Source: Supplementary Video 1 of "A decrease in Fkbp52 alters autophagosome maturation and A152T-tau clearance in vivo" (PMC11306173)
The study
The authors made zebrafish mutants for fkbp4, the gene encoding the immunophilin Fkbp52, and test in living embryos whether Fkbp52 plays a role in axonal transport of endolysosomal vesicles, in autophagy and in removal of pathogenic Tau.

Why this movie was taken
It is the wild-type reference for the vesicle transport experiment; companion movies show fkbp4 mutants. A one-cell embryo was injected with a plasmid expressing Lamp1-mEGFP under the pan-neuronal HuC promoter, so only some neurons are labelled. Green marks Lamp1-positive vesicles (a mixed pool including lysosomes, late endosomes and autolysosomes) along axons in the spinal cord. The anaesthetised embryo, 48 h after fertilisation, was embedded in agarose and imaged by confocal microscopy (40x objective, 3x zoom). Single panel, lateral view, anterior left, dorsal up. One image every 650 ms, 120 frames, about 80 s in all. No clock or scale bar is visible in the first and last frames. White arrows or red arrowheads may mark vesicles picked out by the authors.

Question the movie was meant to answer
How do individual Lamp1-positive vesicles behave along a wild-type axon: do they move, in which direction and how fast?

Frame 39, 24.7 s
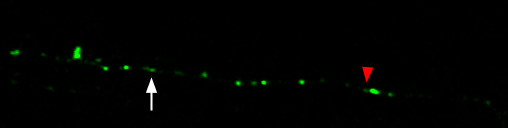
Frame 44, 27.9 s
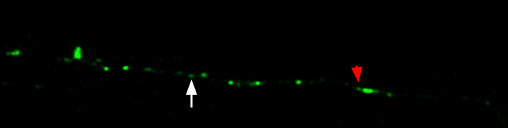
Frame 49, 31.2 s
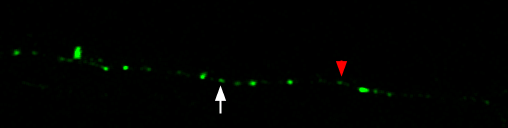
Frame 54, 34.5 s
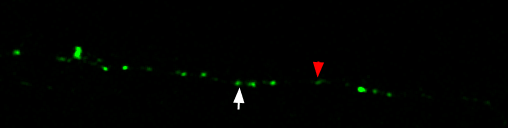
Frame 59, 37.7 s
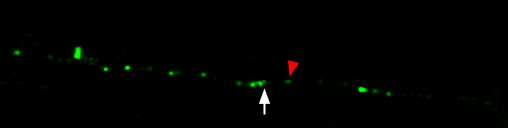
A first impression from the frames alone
Successive organelles stop at the same few places, as if the axon has fixed stations. Seen: a bright vesicle parks just posterior to the anterior parked organelle from about 24 to 36 s and then leaves. After that place is vacated, a bright vesicle stalls again at nearly the same place by 77 s. The next site posteriorly holds a faint spot early on, stops one bright vesicle near 56-59 s and another from about 73 s. Midway, three puncta at 77 s lie almost where the trio lay at 0 s, although members merged, left and arrived in between. In the posterior chain, bright bodies that arrive after 60 s settle where dim puncta already sat from about 30 s. Established: lysosomes can pause at ER contacts, mitochondria, presynaptic sites and microtubule ends. Inference: the stop may belong to the place on the axon more than to the organelle. The notes treat each stop separately and do not bring out this reuse over time. Often a faint resident remains, so the resident organelle could itself be the dock.

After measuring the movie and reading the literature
Moving lysosomes sometimes stop beside parked ones
In one nerve fibre of a living zebrafish embryo, 11 of 28 stops by moving lysosome-type vesicles were beside an already parked vesicle, more than chance predicts but mostly because of one crowded stretch, and the idea of fixed stopping stations was not supported.

The test that the station idea needs, reuse of places above chance, came out negative: 5 reuse pairs against 4.5 in shuffled tracks, and places without a parked vesicle were reused no more than expected. The test would miss weak stations, finding only 9-31% of them if 30% of stops were station-driven. Tests of cause need a second marker or a resident that is removed, and cannot be run on this movie.

What is seen? Lamp1 vesicles run, stop and turn on a background of faint puncta that barely move (kymographs). Most described stops are real. At x=148 two separate vesicles stop, at 55-58 s and from 71.5 s, on a punctum present throughout. At x=125 a vesicle parks from 23 to 36 s and one slows there at the end, but it may be the same vesicle returning. The midway trio ends near where it began, while its bright right member was still drifting. In the posterior chain the late bright bodies reach the dim puncta but keep moving and meet. Drift and repeated frames are excluded.

Do vesicles stop at parked vesicles? Of 28 stops with a visible arrival, 11 were within 0.65 um of a strong resident, against 18% expected (p=0.003-0.005). After removing the resident image, so tracks could not snap to it, 9 of 28 remained (p=0.010). But outside the crowded trio this fell to 4 of 21 (p=0.18), and 57 of 69 visits to residents passed without a stop. The effect leans on one crowded stretch of one axon. Meetings between movers do not explain the stops (7 of 28 against 5.6, p=0.40).

The mutant movies do not confirm it: 4 of 8 stops in fkbp4-/- (p=0.075) and 2 of 5 in fkbp4+/- (p=0.49). No second wild-type movie exists.

The source paper reports velocities only; Figure 2A shows this movie's parked puncta without comment. The nearest paper I opened, a review, already states that stationary cargo impedes moving cargo. A worm study shows repeated pausing at microtubule ends and sets aside sites with a stalled vesicle. The likely closest result, on cargos slowing at stationary organelles, could not be opened. What remains new is only the setting. My reading is irregular stopping with a modest, local effect of crowding or parked organelles, cause untested.

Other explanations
(a) Chance alignment plus local crowding: residents are dense, so random stops hit one 18-28% of the time. For: corrected trio-free tests p=0.18-0.32, Video 2 null. Against: full set p=0.003-0.02, and p=0.010 after correction. About 35%.
(b) Fixed stations owned by the place, without a resident. For: x=234 (f39-43, f90-101) and x=450 (f99-103, f107-117) are each used twice within 1 px; x=171 is used at f57-66 and f77-82, possibly by one vesicle. Against: 2 such pairs against 1.2-1.8 expected; total reuse 5 against 4.5. Weak stations remain possible because power is low. About 10%.
(c) Stops caused by meetings between moving vesicles: some stops do begin at meetings (f91 at x=234), but 7 of 28 onsets have another tracked mover within 6 px against 5.6 with time-shifted tracks, p=0.40. About 5%.
(d) Drift, repeated frames or arrows: excluded. Tracks snapping to residents: tested, lowers the count from 11 to 9 of 28.

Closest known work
Nearest opened: PMC6823667 (review, passages): stationary cargo impedes moving cargo of any type and builds up stalled cargo, notably at actin-rich regions (citing Sood 2018); cargo stalls at microtubule ends (citing Yogev 2016). Same idea; what is left as new is only the setting, Lamp1 vesicles in one zebrafish spinal axon.
PMC7873188 (opened at passages): C. elegans synaptic vesicle precursors pause at fixed microtubule-end locations; sites with a stalled vesicle were set aside because a mover may have paused because of it. Retrograde pause probability 0.24 per microtubule end, against 12 of 69 visits here; different cargo, animal and structural basis.
PMC6333918 (opened at passages): Rab7a late endosomes in retinal axons often pause at mitochondria.
PMC9718525 (opened at passages): LAMP1 organelles in mouse axons in vivo, pausing fraction 0.13; slowing at synapses reported for neuropeptide vesicles.
PMC4695265 (Che et al. 2016, 'Cargos slow down when crossing stationary organelles'): tried, not in the open collection; known only by title and citations, likely the closest result.
PMC3585007: search result only, zebrafish axonal lysosome transport.

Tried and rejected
Reuse above chance: not found. Resident-free stations: not above chance. Stops driven by meetings: 7 of 28 against 5.6, p=0.40. Posterior bodies settling at dim puncta: not so, they keep moving. Enrichment outside the trio: lost after resident subtraction (4 of 21, p=0.18). Power of the resident-shift test: 62% at 30% and 99% at 50% station-driven stops. A check returned no output; its tests were rerun in a check. Cannot be run here: co-label of mitochondria, ER, synapses or microtubule ends, a second wild-type axon, and removal of a resident; blind tracking was not done.

